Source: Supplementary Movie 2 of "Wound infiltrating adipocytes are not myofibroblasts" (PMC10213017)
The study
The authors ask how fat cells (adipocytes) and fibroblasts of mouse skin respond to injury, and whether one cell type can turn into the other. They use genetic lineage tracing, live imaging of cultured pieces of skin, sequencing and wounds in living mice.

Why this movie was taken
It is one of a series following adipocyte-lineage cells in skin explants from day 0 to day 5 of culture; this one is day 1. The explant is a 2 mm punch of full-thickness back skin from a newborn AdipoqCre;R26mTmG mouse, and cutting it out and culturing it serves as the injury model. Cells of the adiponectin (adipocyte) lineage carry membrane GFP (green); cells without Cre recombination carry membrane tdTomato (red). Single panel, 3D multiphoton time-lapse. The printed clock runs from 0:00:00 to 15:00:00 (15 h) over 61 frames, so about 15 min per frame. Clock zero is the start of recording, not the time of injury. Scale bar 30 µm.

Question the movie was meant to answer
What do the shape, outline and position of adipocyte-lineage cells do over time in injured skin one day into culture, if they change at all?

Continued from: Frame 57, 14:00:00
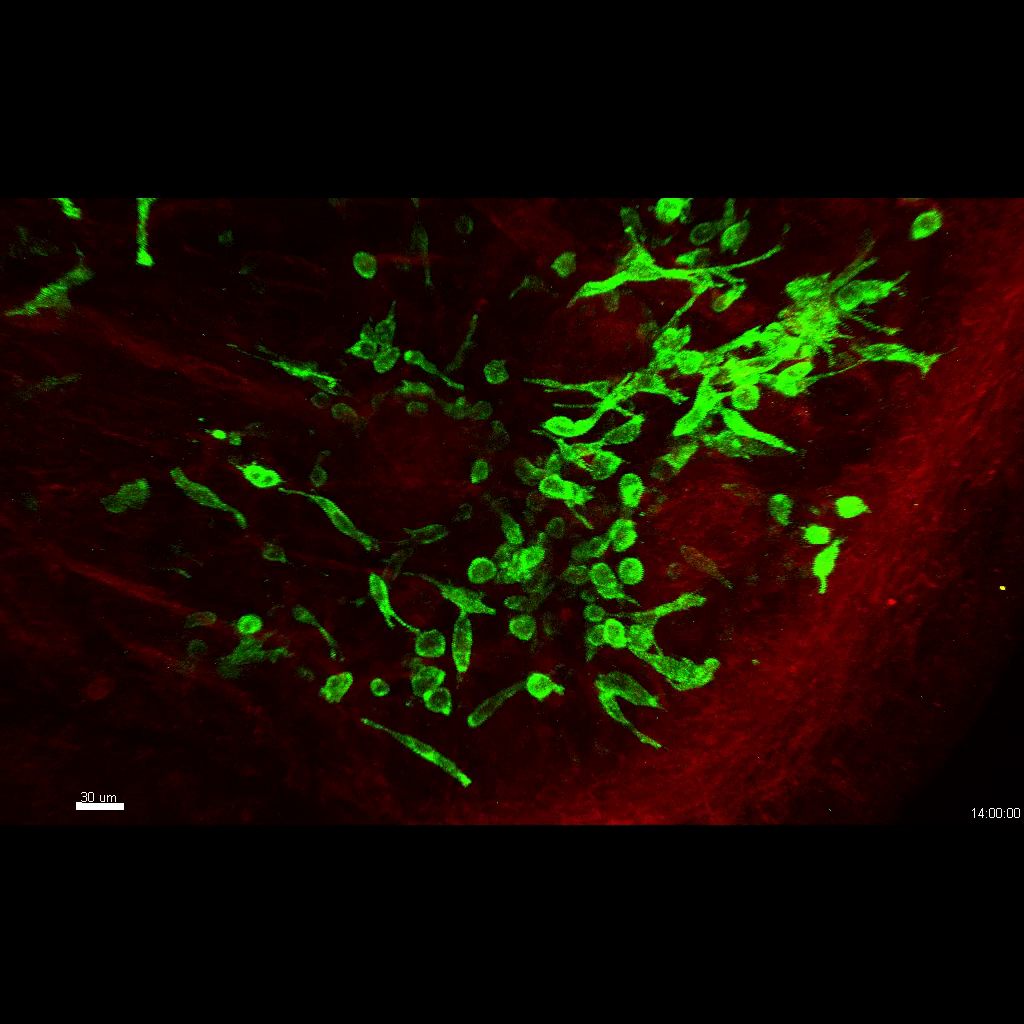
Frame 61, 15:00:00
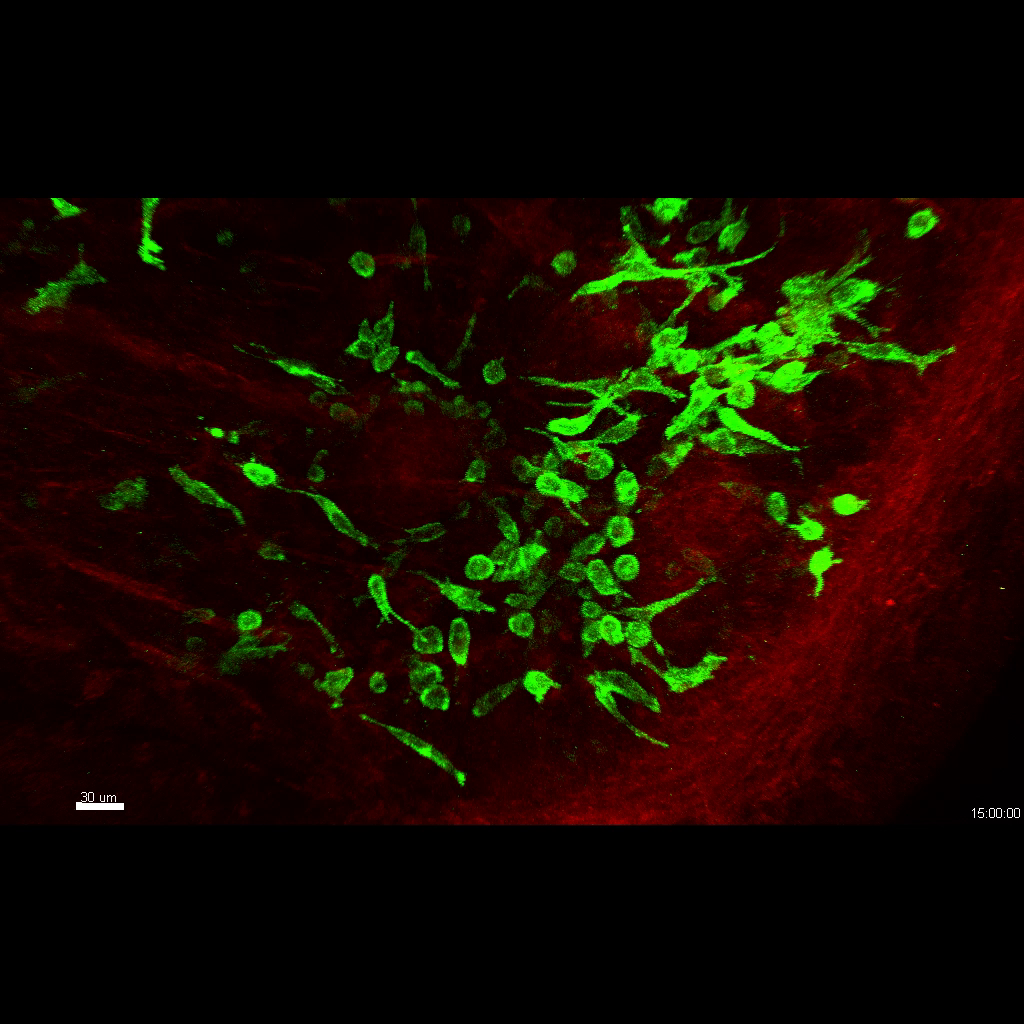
Adipocyte-lineage cells end the recording still remodelling. Below the network, the process that had become blunt narrows into a tapered arm and advances slightly. The compact cell beside it pulls away from the cluster, its link reduced to a stub by 14:45, yet at 15:00 a thin strand spans the gap again, so the contact is being lost and remade. At the network's edge, the slender process that had met a neighbour withdraws by about 20 µm, mostly late, leaving a faint broken trail. Tension on weakening contacts could explain both.

Of the two recently separated margin cells, the round one extends a point toward its oval neighbour; the tapered one becomes more compact. The lens-shaped cell in the sparse region shortens to a plump oval. Near the lower edge, one spindle shortens to an oval, while an oval cell becomes angular. In the far corner, the rejoined pair draws in its outer tip by about 15 µm without moving its bodies.

The sphere and the two-ended spindle both persist. Over 15 h the cells and the tdTomato tissue around them have shifted together by roughly 5–20 µm, on the whole inward from the cut margin, so much of the displacement is passive, probably because the explant is contracting. The lineage itself shows active shape change, often reversible, with more cells rounding up than elongating, and without clear sustained migration or lasting round-to-spindle conversion.

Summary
Mature adipocytes are rounded by stored lipid, although in normal newborn mouse skin many cells of the lower dermis still hold small droplets or none (PMC3608551). In this injured explant, the adiponectin lineage already includes round, spindle-shaped and branched cells at 0:00. Membrane GFP reports ancestry and outline, not lipid content or current identity. Through 6:00, elongated cells extend, retract, fork and round up, sometimes reversing within two hours. From about 8:00, contacts loosen: the star-shaped group at the margin separates into compact bodies by 15:00, and cells below the network and near the lower edge withdraw processes or part. Some contacts are remade within hours. Several pointed or branched cells become round, most strikingly one in the far sparse region that is a sphere from 12:00 to 15:00. Elongation continues elsewhere; a teardrop-shaped cell becomes a two-ended spindle by 12:00 and stays so, and a spindle in the upper sparse region keeps the fine processes it grew from about 9:00. Cells and surrounding tissue shift together, mostly inward from the cut margin, by roughly 5–20 µm. Protrusion, contraction and changing adhesion probably drive the shape changes, but none is labelled. The dense network persists throughout.

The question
Adipocyte-lineage cells one day into culture actively change outline but mostly stay in place within their tissue. The movie answers this partly. Reversible reshaping is clear from 0:00 to 8:00. Later, lasting change runs both ways: already polarised cells lengthen, while margin cells, the far sparse cell and a few small cells shorten or round up, and rounding is the commoner outcome. Sustained migration is not evident; much displacement is shared with the tissue, though one process entering at the field border from about 4:30 belongs to a cell whose body cannot be followed. No round cell clearly becomes a lasting spindle. In the study's day-0 explant the cells are mostly round, oval or short-tapered, so elongation probably arose before this recording, but that is another piece of skin. Shape alone cannot show conversion to fibroblasts, and without an uninjured control the behaviour cannot be attributed to injury.

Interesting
First, the margin group breaks into compact bodies, and an isolated cell becomes a bright sphere, while the nearby network holds together. Local loss of adhesion, altered matrix or early cell stress could explain this; the sphere does not divide within 3 h. The changes are clear; their cause is not. Labelling matrix and cell-cell adhesions, with a death dye, would test it.

Second, some spindle processes end at lineage neighbours: from 12:00 one reaches the oval cell beside the two-ended spindle, and another touches a round cell, draws back and touches it again. Cells may seek contact or share a matrix track. I am moderately sure of the proximity, but not of true contact. Collagen second-harmonic imaging and multicolour membrane labels would help.

Third, one body at the far edge of the sparse region becomes two between 8:15 and 8:30; they move to about 28 µm apart by 12:00, then touch again by about 12:45. Division would mean lineage cells proliferate, but overlapping cells that part and rejoin are equally possible; my confidence is low. A nuclear reporter with EdU would decide.

